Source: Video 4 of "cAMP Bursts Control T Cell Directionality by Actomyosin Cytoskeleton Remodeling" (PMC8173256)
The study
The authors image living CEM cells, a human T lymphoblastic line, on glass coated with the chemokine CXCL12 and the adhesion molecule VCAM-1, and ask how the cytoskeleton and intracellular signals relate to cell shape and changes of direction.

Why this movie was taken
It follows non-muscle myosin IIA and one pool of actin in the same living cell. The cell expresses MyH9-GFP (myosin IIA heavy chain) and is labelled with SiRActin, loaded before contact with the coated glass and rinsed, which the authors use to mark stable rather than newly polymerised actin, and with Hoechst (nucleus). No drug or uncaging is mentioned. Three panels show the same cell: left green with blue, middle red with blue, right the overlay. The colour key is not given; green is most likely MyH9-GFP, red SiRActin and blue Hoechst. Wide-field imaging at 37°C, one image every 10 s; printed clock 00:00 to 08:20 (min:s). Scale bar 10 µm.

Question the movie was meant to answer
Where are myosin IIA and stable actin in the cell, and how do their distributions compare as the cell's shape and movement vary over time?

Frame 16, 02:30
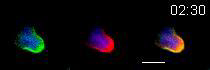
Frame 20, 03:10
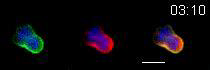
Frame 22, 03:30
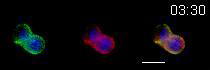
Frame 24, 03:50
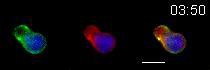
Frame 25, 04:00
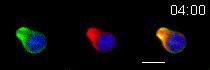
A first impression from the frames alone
The contractile sector makes almost one full turn round the cell in a constant sense. Frames: the strongest shared myosin IIA/SiRActin site passes from the rear (02:20-02:30) along one flank (03:10-03:20), to a spot beside the former front (03:30-03:50), to the new pole (04:00), over the opposite flank (05:10-05:50), on to the next side (06:50-07:20, mainly SiRActin) and to the base of the final lobe (07:50). No drug or uncaging is mentioned, so the motion appears to arise within the cell. Inference: an excitable RhoA/actomyosin wave or cortical flow could move round the cell, making turning and reversal stages of one process instead of separate polarity decisions. The weak link is 03:20-03:40, when the old cap fades and neither protein is strongly one-sided, so collapse and rebuilding could imitate travel.

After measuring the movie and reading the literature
Contractile cap shifts clockwise once, through two weak stages
In one crawling T cell (1 of 1 in this movie) the patch rich in myosin and stable actin changed sides by about one full clockwise turn in 5 minutes, but the first half is a front-rear switch the authors already describe, and a second cell did not keep one sense, so a constant-sense rotating wave is not supported.

A migrating T cell keeps myosin IIA and stable actin in a cap at its rear. The first reader saw this cap make almost one full turn in one sense and suggested a rotating RhoA wave. No test here can see RhoA or follow a piece of cortex, so the cause stays open; what can be tested is the path.

In this one cell, from frame 16 to 48, the mean direction of rim signal adds up to -358 degrees for myosin and -379 for SiRActin, with 26 and 27 of 32 steps clockwise. As a sequence of places the observation stands. As travel, only part of it does.

The first half is a front-rear switch. Between 02:30 and 04:00 the old rear dims (myosin 118 to 41), the retracting front lobe brightens (43 to 149), and at 03:30-03:40 asymmetry nearly vanishes. The lower flank is brighter and turns the average clockwise, but I see no peak moving along it.

The second half is a real sideways drift. From 04:50 SiRActin moves smoothly through about 200 degrees while the cap broadens and the cell rounds. Myosin follows until about 07:10, becomes almost uniform, and a narrow band appears under the final lobe at 07:50. Nuclear texture does not turn with the cap, though the nucleus offset does, and compression weakens the texture test.

The sense is not constant. Frames 1-16 have the opposite net sense. In Movie 3 the lower cell appears to switch counter-clockwise, then clockwise; its first switch also passes through weak asymmetry (0.02-0.16), so that sense is as insecure as here. Against me, step-wise and 30 s nulls reject chance inside the chosen window (p up to 0.003); with 60 s blocks over the whole movie p is 0.17 and 0.33.

The source paper already reports the biology: myosin and stable actin relocalise to the retracting front, become the new back if direction changes, or spread evenly on rounding, and it cites this movie. Its kymograph runs along the migration axis (legend and Methods; picture not viewed; Figures 3 and 4 not viewed). Contraction waves that circle a cell are known in mouse blastomeres.

My conclusion: reversal and rounding, two known stages, happened to follow each other with the same sense. What is left is whether the cap slides as a unit or dissolves and rebuilds. Imaging every 1-2 s with photoconverted myosin would tell: converted label moving to the new pole supports sliding, unconverted myosin gathering there supports rebuilding.

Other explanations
Rotating excitable RhoA/actomyosin wave (about 7%): for, smooth leg 2, same sense twice, step nulls in the window; against, no travelling peak in leg 1, two near-zero stages, opposite net before frame 16, mixed sense in Movie 3. Needs a RhoA sensor; not available.
Cortical flow of the existing cap along one flank, sense set anew each time (about 15%): for, brighter flank in leg 1, one-sided streaks in 2 of 2 Movie 3 switches (by eye), and the authors' words that stable actin 'will migrate entirely to this point'; against, the new pole rises faster than the flank and both flanks brighten. Needs photoconverted myosin or faster imaging; not available.
Rolling or swivelling of a weakly attached rounded cell (about 8%, leg 2 only): for, nucleus offset turns with the cap, and rounded cells exert no measurable force; against, Hoechst texture does not turn with the cap, within weak resolution; out-of-plane rolling is untestable here.
Display or compression artefact: unlikely to create cap positions seen in both channels; it does limit fine paths.

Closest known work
Nearest, opened: PMC8173256 (source): same cell, same rear-to-front relocalisation and later uniform spread; it does not report, in the parts read, the sideways drift or its sense, which is what is left as new and rests on one cell. PMC8982894 (passages opened): periodic contraction waves that travel around mouse blastomeres; a repeating wave, in large non-migrating cells. PMC8595366 (passages opened): light-induced reversals of HL60 neutrophil-like cells in channels, with slow myosin II redistribution; same kind of reversal, but one-dimensional and induced. PMC12148041 (abstract; opened with no matched passage): stochastic actomyosin waves to the rear of fly fat body cells. Abstract only: PMC7380942 (periodic RhoA/Rac1 waves), PMC2808253 (unstable uropods in nocodazole-treated T cells).

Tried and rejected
Nucleus-centred instead of cell-centred angles: same course. Contour profiles split into two flanks to look for a moving peak in leg 1: none evident, but noisy. Sign-flip nulls: result depends on block length and chosen window. First track of the Movie 3 lower cell was lost after frame 51, redone in a check. Movie 3 upper cell jumps both ways at weak asymmetry, net angle not used. Movie 9 masks split, not used. Movie 8 opened, not analysed (caged-cAMP release). Searches for T cell uropod sliding or a circling actomyosin wave in T cells gave no match among the titles and openings returned.

